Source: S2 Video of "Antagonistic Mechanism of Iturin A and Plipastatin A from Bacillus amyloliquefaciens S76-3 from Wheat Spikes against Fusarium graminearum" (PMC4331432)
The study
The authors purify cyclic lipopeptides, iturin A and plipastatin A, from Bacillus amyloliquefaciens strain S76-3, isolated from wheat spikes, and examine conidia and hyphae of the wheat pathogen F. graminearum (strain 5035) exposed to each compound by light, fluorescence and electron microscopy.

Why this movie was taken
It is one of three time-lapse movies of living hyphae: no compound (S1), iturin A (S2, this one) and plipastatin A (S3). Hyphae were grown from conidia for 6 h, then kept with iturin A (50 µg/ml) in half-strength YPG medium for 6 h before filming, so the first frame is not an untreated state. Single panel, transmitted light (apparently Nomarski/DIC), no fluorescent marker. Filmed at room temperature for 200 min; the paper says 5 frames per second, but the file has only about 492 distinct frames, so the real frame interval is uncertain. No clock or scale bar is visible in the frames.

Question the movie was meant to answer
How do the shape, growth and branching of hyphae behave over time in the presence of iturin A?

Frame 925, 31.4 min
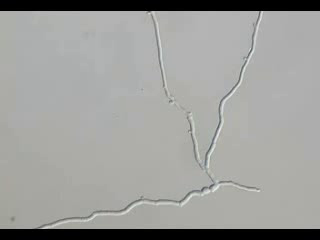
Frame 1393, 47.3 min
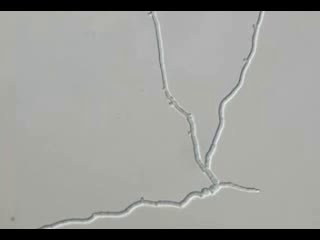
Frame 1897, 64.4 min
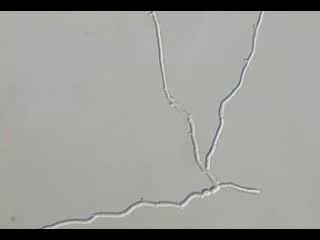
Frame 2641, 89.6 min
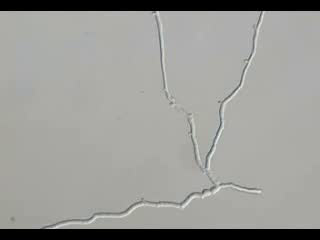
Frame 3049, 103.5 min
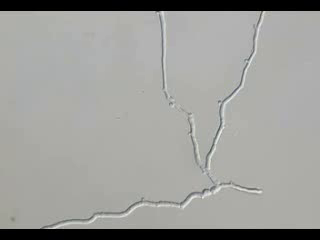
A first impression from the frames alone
Outgrowth sites keep starting along old hyphal walls, but nearly all stop within about one hyphal width. Seen: knobs appear by 12-19 min on several hyphae, at the right hypha's bend by about 75 min, at the short hypha's bend by about 100 min, and at more sites by 139-150 min. The earliest are still stubs after about three hours. Only the right bend knob becomes a peg of about one and a half widths. Established: a new branch needs a polarity site to form and then be maintained by focused vesicle delivery and turgor. Inference: starting an outgrowth and sustaining it may be separable here. A pore-forming lipopeptide might spare initiation, or provoke it by membrane stress or calcium entry, while blocking elongation. Isotropic bulging of weakened wall, or plugs of extruded material, would look similar in transmitted light.

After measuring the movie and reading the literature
Drugged fungus keeps sprouting stubs that stall
In the one film of a fungus kept in a Bacillus antifungal compound, about twelve new side knobs (nine of them clear) sprout along old filaments; the first four grow for about ten minutes and then almost stop, while most of the later eight were filmed too briefly to call stopped.

First, the limits. There is one iturin A film, no wall, actin or calcium marker and no washout, so the identity of the knobs and the cause of stalling are untested.

A filamentous fungus extends at its tips and makes side branches by setting up new tips on older wall. The first reader saw such sites start in iturin A but fail to lengthen. In the pixels I find 12 new outgrowths, nine of them clear, on about 0.72 mm of hypha. Four appear together at 15-17 min, grow at 8-14 µm/h for about ten minutes, then hardly at all for two hours, ending at 3.4-4.8 µm, below one hyphal width. Eight more begin between 72 and 139 min. One, at the right bend, becomes a peg of about 10 µm and is still growing at the end. Exposure, drift and the stage jump do not make the stubs.

In the untreated film two of two new branches keep lengthening. One, starting at 18 min, is 17 µm long 90 min later, when the four early treated stubs are about 3 µm: real stalling, 4 of 4. The other is only 4.6 µm after 50 min, like treated second-wave stubs (2.7-6.1 µm), and the treated bend peg keeps pace with it (8.5 against 9.2 µm at 90 min). So stalling is not shown for the later eight. Control branches also grow faster early, so handling may contribute.

New sites are more numerous than in the control, 12 against 2 (p = 0.005), and the control's coarser scale does not explain it. But with nine against a possible three p is 0.062, and counting branches the control already carried gives 12 against 9, p = 0.29. Initiation continues; that it is raised is not shown. The existing short tip also barely advances, so limited extension is general. With plipastatin, pegs lengthen and then balloon.

The paper prints this field in Fig 6 with arrows on two of these knobs, calls it conglobation, and reports 5 µm against 65 µm of branch growth. Figs 5 and 7 show rounded, damaged hyphae, which favours its reading for some knobs; S3 Fig is not informative here. Its phrase 'inhibited branch formation' fits this film less well than inhibited elongation. Growth inhibition with continued or increased branching is known in this species with MsDef1; bacillomycin D, a close relative of iturin, is reported to inhibit branching. What remains new is small: the count, the timing and the stall of four early stubs.

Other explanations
1. Conglobation, i.e. isotropic bulging of weakened wall, as the authors describe: about 25%. For: Fig 5 shows round balls along treated hyphae; Fig 7 shows rounded treated profiles with thin or gapped wall and sparse cytoplasm. Against: R_bend is a narrow cylinder; stubs hold a small size instead of inflating. May apply to the round bright R_low and low_4.
2. Extruded material or lipid-like protrusions: about 10%. For: seen in DIC in AmBisome-treated Candida (PMC12884456); debris appears by the short hypha at about 111 min. Against: fixed sites for up to 3 h, hypha-like shading, peg shape.
3. Handling-triggered synchronous branching (a trigger, not exclusive): about 30%. For: first wave starts about 10 min after refocus/exposure change; medium was added to each slide; S1's c2 also starts at about 18 min and the S1 branches c2-c5 grow fastest in the first 25 min.
4. Focus or codec artefact: under 3%; stubs persist across thousands of frames and the 4411 jump.

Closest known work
Nearest: PMC4331432 (source; opened): same film, stubs pointed at as conglobation, restricted branch length. Left as new: count, onset times and the stall of 4 early stubs.
PMC3076432 (opened, passages): defensin MsDef1 permeabilises F. graminearum and inhibits growth while inducing hyperbranching. Same fungus and same idea; different compound, and its tips swell and divide.
PMC12884456 (opened, passages): live imaging; Caspofungin gives subapical branching after lysis, AmBisome gives arrest in under 15 min and lipid-like protrusions in C. albicans. Different drugs and fungi.
PMC12206857 (opened, passages): bacillomycin D on F. graminearum, vesicular structures, growth and branching inhibited; end-point only. This goes against spared initiation.
PMC8620035 (opened, passages): mycosubtilin, swollen conidia, less germ-tube elongation.
PMC5711811 (opened, passages): lipopeptides, balloon-like plasma membrane in F. graminearum.
PMC8472358 (opened, passages): iturin A5, deformed F. oxysporum hyphae.
PMC6693446 (opened, passages): nothing relevant found.

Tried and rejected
Claim that nearly all stubs stop: narrowed to 4 of 12, since control c1 is equally short at equal age. Claim that initiation is raised: not kept; p depends on which sites count (0.005 to 0.062) and vanishes with old branches included (0.29; 9 v 9, 0.55). Worry that S1's coarser scale hides stubs: tested by downsampling, not the explanation (by eye). Two waves as colony-wide growth permission: dropped, no replicate, and the short tip's later advance is confounded by a bead beyond it. Bend preference: too few sites. First tracker failed and was rewritten; tip trace failed for low_3 transiently and c2 after 150 min, windows not used. A check width is dark-to-bright spacing only. A check was empty.

